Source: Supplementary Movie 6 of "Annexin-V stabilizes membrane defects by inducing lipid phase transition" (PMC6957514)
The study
The authors use high-speed atomic force microscopy (HS-AFM), fluorescence methods and simulations to ask how A5, a protein that binds negatively charged lipids in the presence of calcium, affects membranes and might act in membrane repair. The system is cell-free: purified human placental A5 on DOPC/DOPS (1:1) bilayers supported on mica, in buffer with 2 mM calcium.

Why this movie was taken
It follows Supplementary Movie 5, in which lipid vesicles were added to membrane patches already covered with A5. Here supplemental A5 was added to the fluid cell and an area around small membrane defects was imaged. Single panel, no fluorescent marker: HS-AFM maps surface height, and by the usual convention brighter means higher (no colour scale is given). The image is built line by line. Field 400 nm x 400 nm, 0.2 s per frame; printed clock 0.0 to 16.0 s. Time since A5 addition is not stated. The frames carry no labels identifying structures.

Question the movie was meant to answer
How does A5 behave around membrane defects after more A5 is added, and do the defects change?

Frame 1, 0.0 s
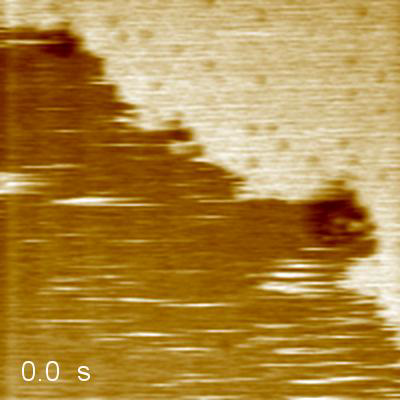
Annexin-V (A5) binds phosphatidylserine-rich bilayer through calcium ions. On such membranes it is known to form trimers that pack side by side into a rigid two-dimensional lattice, whereas unassembled A5 diffuses quickly. With 2 mM calcium and half the lipid being DOPS, binding should be strong here; the experiment asks whether extra A5 extends the lattice and what that does to nearby holes.

The scene has three height levels. The tallest, a continuous plateau, is probably A5 lattice on bilayer; its shallow pits, about 10 nm wide, could be missing trimers or small packing faults. It ends at a ragged, stepped margin, as expected where a protein array stops growing. The lower, smoother area beside it is probably bilayer without assembled A5, perhaps membrane supplied by the earlier vesicles. The lowest spots lie against the lattice margin, the largest roughly 60 nm across. These are the likely membrane defects, where bilayer is missing and mica may be exposed. Some taller material already sits inside the largest one, of unknown identity.

Brief streaks over the uncrystallised area, dense below the largest defect, fit A5 moving faster than the line scan, though loose lipid could look similar. So the lattice stands beside open defects, with mobile material available next to them; one frame cannot show growth.

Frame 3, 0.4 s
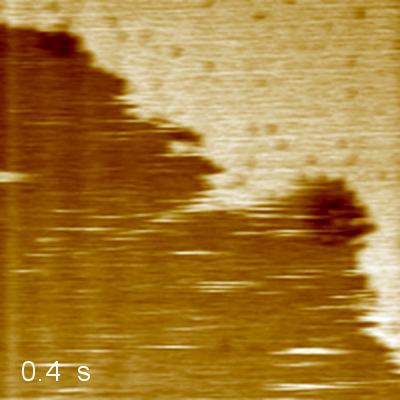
The A5 lattice appears to be exchanging protein at its margin within fractions of a second, while its interior stays put. Between the two defects the edge has gained a streaky tongue over the lower membrane, whereas below the larger defect the array has lost part of a projection. Gains and losses side by side fit trimers attaching and detaching at weakly held edge sites, with no clear net advance yet. The ragged, streaked outline suggests some exchange faster than one frame, though scan-line jitter or tip disturbance could contribute.

Inside the array, several pits keep their places, as expected of a rigid lattice; others are fainter or deeper, perhaps through vacancy filling and emptying, but this is close to the noise.

Both defects remain open. Along the upper rim of the larger one, the tall layer has given way to intermediate height, so protein may have left there, and the material inside looks less distinct. Nothing yet shows sealing.

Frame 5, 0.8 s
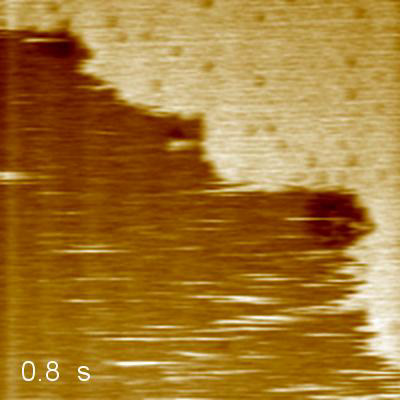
A5 keeps trading places at the lattice margin, now with a clear gain on the upper rim of the larger defect. The tall layer has refilled the strip it had left there and stepped roughly 10 nm toward the hole, leaving a straighter border. Below the defect the array has also pushed out ragged, streaky projections. Meanwhile the tongue between the defects broke up and vanished, as expected if its protein had few lattice neighbours holding it.

The array has also drawn back from a small tall island midway along the margin, fully exposing a tiny low spot that already lay beside the island at 0.0 s. It is clearly lower than the bare membrane around it, so it is perhaps a third defect. The island stays put, so it is probably anchored, unlike the streaking material, which is still abundant over the lower membrane and could supply or receive edge protein.

The larger defect's deep floor remains open. A finger of material reaching in from its lattice side persists, so the earlier fading was probably fluctuation. Protein now borders the hole more closely, but the bilayer has not visibly sealed.

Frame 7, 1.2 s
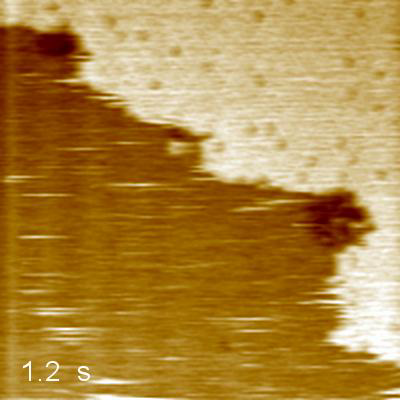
The A5 lattice has now advanced below the larger defect. About half of the ragged projections there had gone by 1.0 s, but by 1.2 s a solid front stands roughly 10–35 nm further out over the lower membrane, and beyond its starting line too. Trimers probably stabilise one another as gaps between fingers fill, since an infilling trimer touches more neighbours than one at a tip. Streaks beside this front have become sparser, which fits capture of mobile A5, although streak density fluctuates anyway.

Midway along the margin, the array has grown back toward the fixed island, narrowing the low spot to a slit. A notch in the edge beside it has apparently closed over, leaving a pit, which suggests vacancies can be trapped as the lattice grows.

Protein now flanks more of the larger defect's lower side. Its floor remains open and mottled, with the internal finger still present, and the smaller defect is open too. The lattice has grown around the holes without sealing them.

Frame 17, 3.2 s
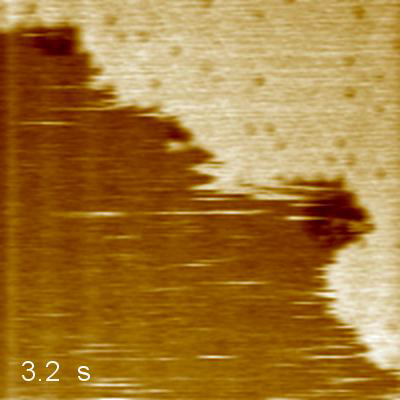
The A5 lattice below the larger defect has swung in and out over these two seconds but kept most of the ground it had won. The front was cut back by 1.6 s, leaving a few fingers, and refilled by about 2.0 s. By 3.2 s its outer corner had worn away by roughly 10–30 nm, while the part nearest the defect stood level with or slightly ahead of its 1.2 s line. Averaged over the last few scans, lattice here covers about a fifth more area than in the first second, so a slow net gain may underlie the faster exchange.

Between the smaller defect and the fixed island, the array has instead retreated by roughly 10–35 nm, reopening the low spot beside the island. It has also pulled back about 10 nm from the larger defect's upper rim. Many interior pits keep their places, so the field has hardly drifted; loss is at edges, where trimers probably have fewer neighbours, though the tip may help dislodge them.

The lattice on the larger defect's far side and the finger there barely move. Both defects stay open.

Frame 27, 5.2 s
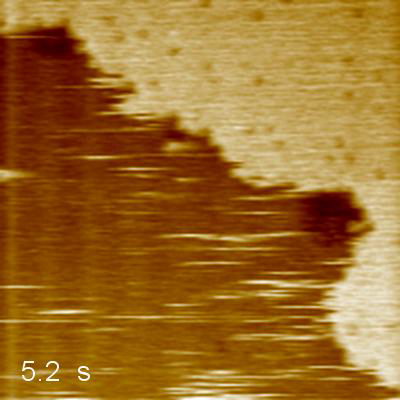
The A5 lattice margin is fluctuating quickly, but below the larger defect its average position keeps moving outward. Ragged projections built up there until about 4.2 s. The part touching the defect then lost roughly 30 nm, while the middle held and the outer corner finished about 15–20 nm ahead of 3.2 s. Over the last second the lattice here covered about half as much area again as at the start, although dense streaks inflate that figure. These streaks fit detached or not yet captured A5, though tip disturbance could add to them.

On the other side of the larger defect the balance runs the opposite way. By 4.2 s the array had reached the fixed island and sent a tongue past it, yet a low slit remained uncovered between them. Since A5 needs lipid to bind, this supports the low spot being a third small defect. The tongue was gone by 4.6 s, and by 5.2 s the array had withdrawn on the island's larger-defect side by tens of nanometres along some scan lines.

Both main defects stay open, and the finger in the larger one persists. Its floor looks less mottled, but overall contrast is darker here, so I would not claim material left.

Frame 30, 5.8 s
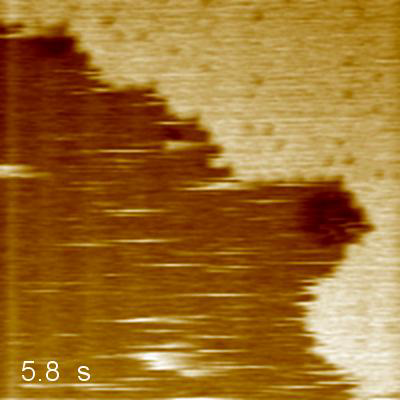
The A5 lattice is gaining below the larger defect while losing toward the smaller one. Below the larger defect the array moved out about 10–35 nm. By 5.6 s ragged projections had formed near the defect and at the outer corner, and by 5.8 s the recess between them had filled to a fairly solid front. This supports infilling at sites where trimers contact more neighbours. It also adds to a trend: lattice here now covers roughly twice its area in the first second.

Between the smaller defect and the island, the margin was already eroding by 5.6 s and lost a further block of about 25–30 nm in the last 0.2 s, probably because its trimers were weakly held. The array also withdrew about 10 nm from the larger defect's upper rim, after briefly reaching over that side at 5.4 s. Whether protein lost from one stretch supplies the other cannot be told.

Over the uncrystallised membrane, recurring streaks resolve into a patch about 50 nm long, perhaps a slower A5 cluster or a new lattice nucleus; loose lipid is possible. The larger defect's finger looks fainter, but both main defects remain open.

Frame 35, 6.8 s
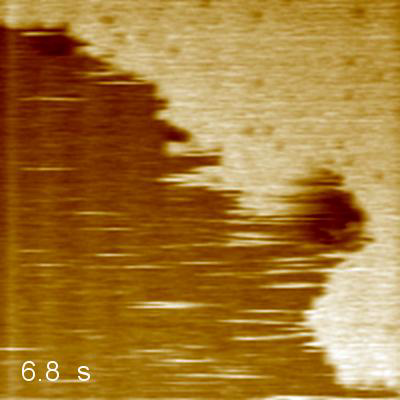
The A5 lattice has grown strongly along the margin between the fixed island and the larger defect, so it now starts to wrap round that defect's open, uncrystallised side. Growth was concentrated after 6.4 s: the array came down about 30 nm beside the hole and reached the island, with ragged fingers and dense streaks ahead, as expected if mobile A5 attaches at many edge sites. The low spot beside the island is now a small inlet the protein has not covered, further support for missing bilayer there.

Below the defect, the front retreated and regrew but ended close to its 5.8 s line, so that advance has held for a second at about twice the starting lattice area. Nearer the smaller defect the array meanwhile drew back by up to about 45 nm, and along the larger defect's upper rim a notch of intermediate height opened by 6.2 s and persisted. Gain and loss therefore coincide at different stretches of one lattice.

The patch over the membrane at 5.8 s was gone by 6.0 s, so it was not a stable nucleus; it probably diffused away or dispersed. Both main defects remain open: A5 is framing the larger one, without visible sealing.

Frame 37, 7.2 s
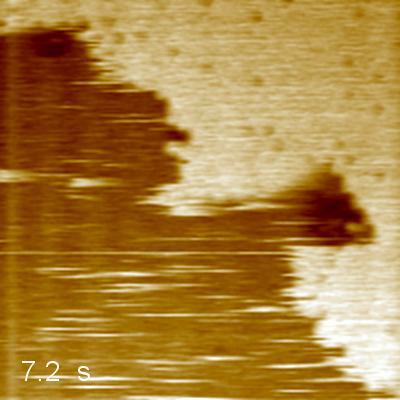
The A5 lattice is now closing around the larger defect from both sides, leaving its open side as a corridor only about 35–40 nm wide. On the island side, the array filled in behind its fingers to a broad, nearly straight front by 7.0 s, and by 7.2 s it had pushed a tongue further over the lower membrane. Below the defect, a new ragged block extended about 35 nm between 7.0 and 7.2 s. Concave corners like these probably favour growth because arriving trimers meet more neighbours.

The same lattice lost roughly 15–30 nm at its outer corner, so gain still coincides with loss. Whether protein moved directly from one site to the other cannot be told, though abundant streaks suggest a shared mobile pool.

At the defect's upper rim, the notch merged with the hole, giving it a pointed outline, and material on its lattice side persists. A5 is narrowing access to the hole, but its deep floor remains open, as do the smaller defect and the uncovered inlet beside the island.

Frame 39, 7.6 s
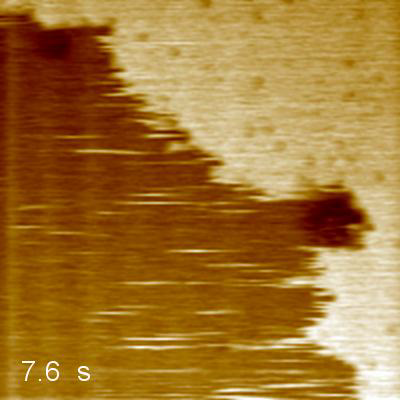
The A5 lattice has let go of most of what it had just gained, so the closing corridor I described at 7.2 s was another reversible swing rather than the start of an enclosure. Below the larger defect, the new block was lost by 7.4 s, a retreat of about 35 nm, with only slight regrowth since. On the island side, the tongue broke into fingers by 7.4 s and was gone by 7.6 s. The stretch nearer the smaller defect also drew back about 20 nm, leaving an oblique, serrated edge. Concave geometry evidently did not stabilise these additions; many trimers there were probably still weakly bonded, although tip forces could speed their loss.

Yet the lattice refilled the notch at the larger defect's upper rim, advancing roughly 20 nm and blunting the hole's outline.

The smaller defect stays in place as protein recedes around it, supporting a hole in the bilayer rather than a gap in the lattice. Both main defects remain open.

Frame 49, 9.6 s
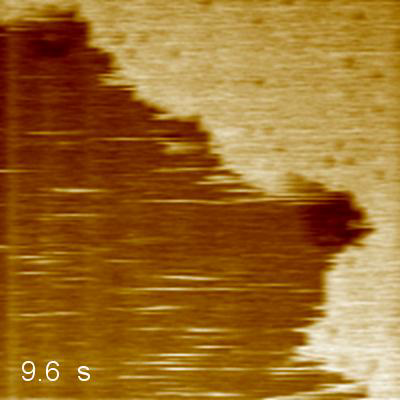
The A5 lattice has repeatedly touched and left the lower side of the larger defect, and the hole has not followed it. By 8.2 s the block of array under the hole had receded by tens of nanometres, baring lower membrane along much of that rim. It re-contacted the rim by 8.4 s, put out a pointed lobe at 8.8 s and let go again by 9.0 s, ending in a straighter front short of its 7.6 s contact while the outer corner gained. Because the rim held its place beside bare membrane, the hole's outline there appears set by a bilayer edge, with protein docking against it rather than defining it.

The smaller defect makes the same point. From about 8.0 to 8.6 s the lattice drew away on most sides, leaving a distinct low hole in uncrystallised membrane, with a small bump on its floor. Elsewhere the array withdrew about 20 nm from the island, which stayed fixed and now stands free, but regained roughly 20 nm toward the smaller defect. A streaky patch ahead of the front at 9.2 s, gone by 9.6 s, again looks like a short-lived A5 cluster, though loose lipid is possible.

Intermediate height has reappeared at the larger defect's upper rim, so the earlier refilling there was also temporary. Its finger persists, and neither main defect has clearly shrunk.

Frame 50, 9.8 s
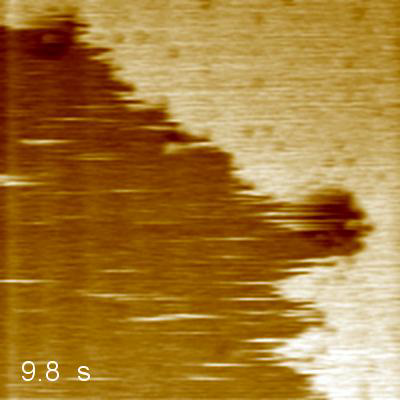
The A5 lattice regrew below the larger defect in a single 0.2 s frame, adding two separate lobes rather than an even front. The lobe nearest the hole reaches about 45–50 nm further over the lower membrane and again borders part of the hole's lower side. The second, toward the outer corner, gained roughly 25–40 nm, while the recess between them barely moved. Such speed suggests many trimers were captured almost together, probably from the mobile pool, with ragged tips still poorly bonded; earlier lobes here did not last.

Nearer the island, the array extended about 15–20 nm and sent a thin arm to it, again leaving a low slit uncovered, while losing some 10–15 nm on the larger-defect side.

The lattice also refilled the larger defect's upper rim. Streaks across its mouth fit loosely held A5 or lipid, perhaps dragged by the tip, not a stable bridge. A small bump stands in the smaller defect where one was visible at 8.2–8.6 s and, near the hole's rim, at 2.0 s. It is probably material fixed on the floor, or a site that is repeatedly occupied, rather than repair beginning. Both floors remain open.

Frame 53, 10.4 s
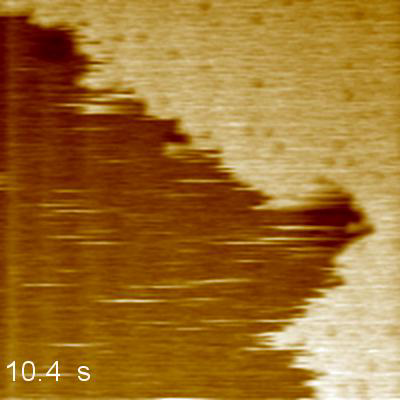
The A5 lattice reversed the two-lobed growth below the larger defect in steps. By 10.0 s the lobe nearest the hole had drawn back about 25 nm while the recess filled, briefly straightening the front. That lobe then kept eroding, about 60 nm in all, while the outer lobe re-formed, so growth sites switch within tenths of a second.

Between the smaller defect and the island, the array gained tens of nanometres by 10.2 s. A roughly 50 nm block now lies almost cut off by a low gap, perhaps a patch of linked trimers breaking away, though line scanning could split a moving edge.

Tall material has covered the larger defect's lower, lattice-side corner since 10.2 s, and the deep floor looks narrower. Lipid may have moved in beneath A5, or protein may overhang the rim. If this lasts, that edge is less fixed than I suggested at 9.6 s. The smaller defect's bump is not visible in this scan, although it has come and gone at this place before, so it is either intermittently occupied or poorly resolved; both defects remain open.

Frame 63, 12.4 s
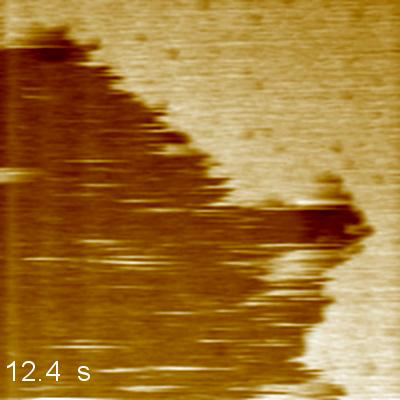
The A5 lattice keeps gaining and losing protein in patches, and a block about 50–60 nm wide now stands next to the larger defect's lower side, almost cut off from the array. Lattice re-contacted that rim by 10.8 s and put out dense fingers by 11.8 s, then pulled back by 12.0 s. The block was absent at 12.2 s, so it appeared within one 0.2 s frame, either as a newly nucleated or arriving cluster or as lattice that grew out and hollowed behind; low, streaked gaps suggest few bonds hold it. A cluster far out on the membrane at 12.0 s was also brief.

Near the island, the earlier near-detached block had vanished by 10.8 s, and regrowth left an oblique, ragged front.

The larger defect's deep floor had reopened by 10.8 s, so the corner cover I noted at 10.4 s was transient, more likely overhanging or loosely held protein than lipid sealing. Its finger persists.

Beyond the smaller defect, lattice advanced tens of nanometres, and taller material now covers part of the hole. The abrupt border could be a change between scan lines, so closure is unproven.

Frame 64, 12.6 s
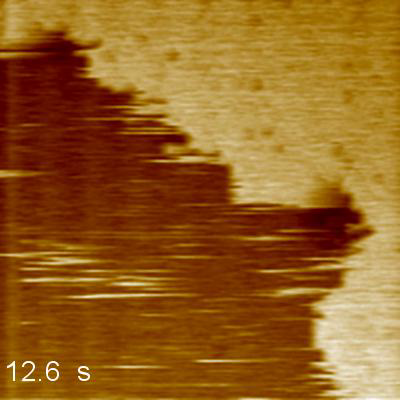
The A5 block beside the larger defect broke up or left within one 0.2 s frame, so its bonds to neighbours were as few as the low gaps around it suggested. Only thin streaks remain there, and the lattice behind it lost a further 10–15 nm, baring lower membrane along the hole's lower side. Dense new streaks lie on the membrane well over 100 nm away. They could be released A5 diffusing as trimers or a small cluster, but the frames cannot link them to the block, and loose lipid remains possible.

Further along this front, by contrast, the middle of the array gained roughly 10 nm, while the outer corner lost about 10–25 nm. On the island side it lost about 20 nm, leaving a nearly straight, steep edge where fingers had been.

The larger defect's floor and finger persist. The smaller defect is low again where taller material had lain over it, so it did not close, although lattice-height material still stands beyond it, behind an abrupt border along the scan direction.

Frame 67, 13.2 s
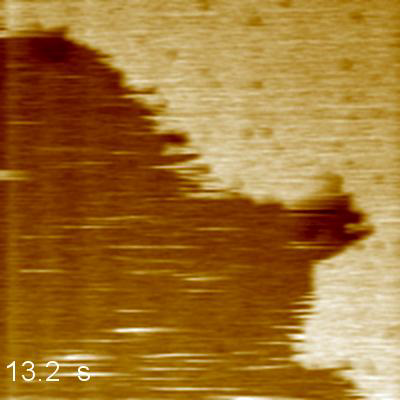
The A5 lattice has regrown on both sides of the larger defect while losing protein elsewhere, so exchange at its margin continues without one direction. On the island side, the steep edge advanced in successive scans by about 20–30 nm, ending in ragged fingers, consistent with stepwise capture of mobile A5. The array again reached the island but left the low inlet beside it uncovered, further support for missing bilayer there.

Below the larger defect, the lattice gained roughly 30 nm by 12.8 s and largely kept it, so protein again lines much of the hole's lower side along a straight, oblique border. By 13.2 s the outer corner had lost about 20 nm.

Near the smaller defect, the array drew back some 25–30 nm, probably because edge trimers detached, though tip forces could help. Lattice-height material beyond this hole also retreated. Both deep floors persist, as does the larger defect's finger, while many lattice pits stay in place: A5 rearranges around the holes without visibly sealing them.

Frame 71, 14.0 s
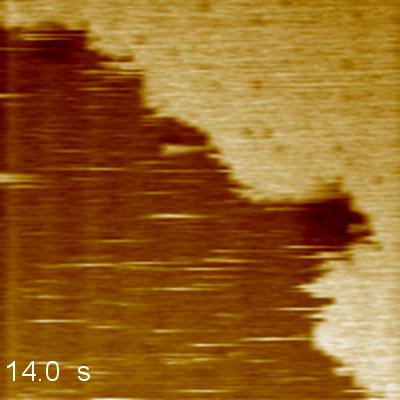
The A5 lattice went through another quick loss and regrowth beside the larger defect and ended with less protein along most of its margin. Below the hole, the part lining the rim lost about 25–30 nm by 13.4 s, so the gain I called kept at 13.2 s was also short-lived. By 13.8 s dense streaks and fingers had brought lattice back along the rim, with an abrupt border suggesting capture during a single scan. By 14.0 s much of this had eroded again, leaving a pointed lobe with few neighbours to hold it, and the outer corner had lost 20–40 nm.

On the island side the array retreated step by step, about 20 nm, but a thin arm still joins it to the fixed island. The inlet it uncovered is wider, and its deepest part, next to the island, is still lower than the neighbouring membrane. Lattice withdrawal has therefore not erased the low spot, which supports a third small defect in the bilayer.

Protein also withdrew around the smaller defect. Both main holes remain open, and the larger one's finger persists.

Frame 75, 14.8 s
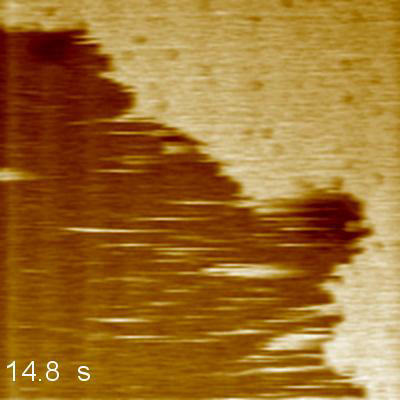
The A5 lattice has lost ground near the larger defect while sending out, or gathering, small clusters of protein just ahead of its edge. By 14.2 s the pointed lobe had gone and the recess beside it had filled. The front then eroded, briefly regrew as fingers at 14.6 s, and ended up to about 25 nm back near the hole, with a small gain toward the outer corner. At 14.8 s a streaked patch about 50 nm long lies beside this front, barely connected, and another lies further out on the membrane. They could be lattice fragments breaking away or mobile A5 assembling; single scans cannot separate these, and loose lipid remains possible for the outer one.

Between the smaller defect and the island, A5 gained about 20–35 nm in places and lost some near the larger defect. The advance narrowed the inlet to a dark slit but did not cover it, which again fits a third small defect. The larger hole's lower rim is mostly bare, yet its floor and finger persist, and the smaller defect remains open.

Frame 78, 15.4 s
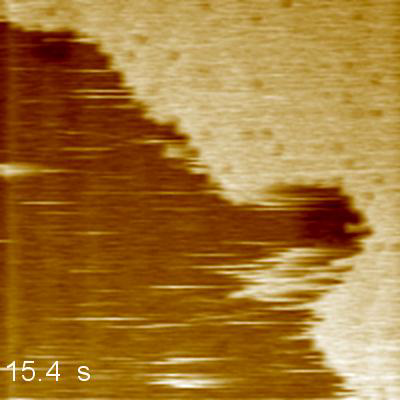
The A5 lattice captured, or nucleated, a large loose patch below the larger defect within about 0.2 s, just after that part of the front had been almost bare. At 15.4 s, dense interleaved streaks and fingers reach roughly 80–90 nm out from the array along the hole's lower side, with low gaps between them. This fits A5 from the mobile pool packing incompletely, with few bonds holding it; similar patches here have dissolved quickly. Behind the patch, the middle of the front stands about 25–30 nm further out than at 14.8 s.

On the smaller-defect side of the island, a projecting block was lost by 15.0 s, leaving a nearly straight slope, while lattice nearer the larger hole advanced some 15–20 nm. Lattice-height protein now lies over the far end of the slit beside the island, but the rest of the slit is still low. As at the larger hole, the protein may be covering a rim rather than replacing missing bilayer, so a very small third defect remains the likelier reading.

The larger defect's upper rim fluctuated through intermediate height and is low again, so protein probably left it. The deep floor stands out clearly, the finger persists, and both main defects remain open.

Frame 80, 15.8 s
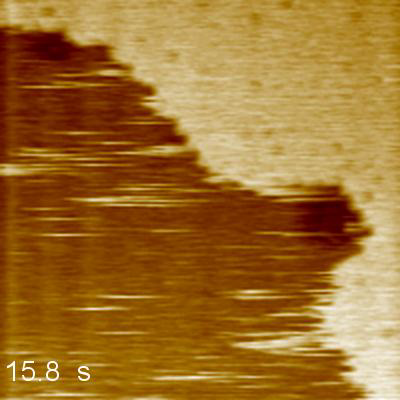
The A5 lattice failed to hold the loose patch below the larger defect, as expected for incompletely packed protein with few neighbours. By 15.6 s its outer fingers had gone, leaving a smaller lobe against the hole. By 15.8 s that lobe was lost too, stripping up to about 100 nm from the patch's former tip. The hole's lower rim lies almost bare in nearly the same place, again supporting a bilayer edge that does not depend on the protein.

Further along this front, A5 formed a thin, streaked tongue, while the outer corner receded about 15–20 nm. Mobile material also crossed the larger defect's open side at 15.6 s without forming a lasting bridge.

Nearer the smaller defect, the array gained slightly, but it lost some 15 nm toward the island and withdrew on the island's larger-defect side. The island is now only a streak, so it may be less securely anchored than I thought. Both deep floors persist, as does the faint finger: A5 exchange continues without visible sealing.

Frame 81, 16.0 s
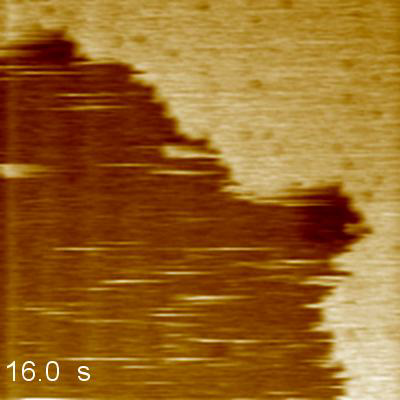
The A5 lattice ends the movie still exchanging protein at its edge, with both defects open. Below the larger hole, the thin tongue of 15.8 s has gone and the middle of the front lost some 10–25 nm, while the outer corner regained roughly 10–20 nm, so loss and capture again coincide. Next to the smaller defect the array filled in about 25–35 nm, and streaky tall material now overlies part of that hole. Its deep floor remains beside it, so this is probably loosely held A5 rather than sealing.

The lattice withdrew some 20 nm on the island's larger-defect side. The island is again a compact block about 50 nm long, joined at one end, so my doubt at 15.8 s about its anchoring was premature.

Over 16 s, interior pits largely stayed put while edges swung by tens of nanometres, as expected if edge trimers have fewer bonds, though the tip may contribute. Beneath the swings the lattice redistributed: below the larger hole it roughly doubled its area during the first seven seconds and still holds about 1.7 times its starting area, while between the smaller hole and the island it has lost about a third. The larger hole and its finger outlasted repeated protein contact: A5 framed the defects without visibly closing them. Slower lipid repair, or events before this movie, remain untested.

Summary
Annexin-V (A5) binds phosphatidylserine through calcium, and its trimers pack into a rigid lattice (PMC9778525). Here a tall plateau, probably A5 lattice on bilayer, borders a lower, smoother layer, probably bilayer without assembled A5. The two deepest spots at the margin are probably bilayer defects; the larger one's floor is about as far below the bilayer, relative to the lattice step, as bare mica is in Supplementary Movies 1 and 5. Deep interior pits stayed fixed over 16 s, while the margin swung by tens of nanometres, often within 0.2 s. Protein pressed toward the larger defect at 7.2 s, let go by 7.6 s, pulled off its lower rim by 8.2 s, formed a loose patch there at 15.4 s and lost it by 15.8 s. Streaks over the lower layer fit mobile A5: trimers at such frame rates show only as streaks (PMC6255864), and in Movie 5 streaks spread as the lattice dissolves.

Beneath the swings the lattice redistributed. Below the larger defect its area rose from about 5,400 nm² in the first second to about 11,500 nm² by 7 s, then fluctuated without further sustained gain and fell to about 9,000 at the end. Between the smaller defect and the island it lost roughly 30–45 nm of edge, mostly by 6–7 s. Small net imbalances on top of rapid attachment and detachment would explain both; transfer from one stretch to the other is possible but not shown.

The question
The movie answers the question partly. A5 exchanges fast at the margin around the defects, growing for several seconds on one side of the larger hole and shrinking on the other. The larger defect keeps a similar position and a deep area of about 1,700–2,200 nm² throughout. Its outline shifts as protein covers and uncovers the rim, most visibly its upper rim. The smaller defect also persists, even when the lattice withdraws from most of its border at 8.0–8.6 s, although tall material partly overlies it at 12.4 and 16.0 s. I saw no convincing sealing or enlargement. In Supplementary Movie 7, recorded afterwards, a hole of about the same area, ringed by lattice, also stays open and constant in area for 13 s.

The movie cannot show whether added A5 caused this. Supplementary Movie 1, an isolated patch before this vesicle and A5 sequence, has similar edge exchange at nearly constant lattice area, so exchange itself needs no added protein. In Movie 5 the lattice dissolves almost completely and streaks surge in the last seconds, so regrowth after addition is plausible, but it is not recorded here. Nor can the movie separate stabilised defects from slow repair.

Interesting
1. Both defects stay put while the front beside them comes and goes. The bilayer edges therefore do not need adjacent lattice to hold their place over seconds; the lattice may stop at them or stabilise them over longer times. Persistence is clear, the cause uncertain. Test: track defects inside, at and away from lattice, with and without A5.

2. The island keeps a fixed site, and the low spot beside it lies below the surrounding membrane in almost every frame, briefly covered near 3.8, 7.6 and 12.2 s. It is probably a third, very small hole. A second tall spot far out on the lower layer recurs at one place but is absent for many frames, for instance around 2.0–2.4 and 7.6–9.0 s. Local anchors, such as mica flaws or trapped lipid, could hold A5 clusters there. I am moderately confident for the island and low spot, less for the other. Test: remove calcium with EGTA; A5 should leave while an anchor or hole remains.

3. Nine of the ten deepest lattice pits are still in place at the end while edge protein turns over. They may be missing non-p6 trimers, which sit in the gaps of the lattice and are often absent in a tagged A5 (PMC9778525). Refilling is then rare; in Movie 7 one pit fills after about 5 s. Persistence is fairly secure, identity a guess. Test: image at higher resolution while varying A5 concentration, and vary tip force to check its contribution to edge loss.

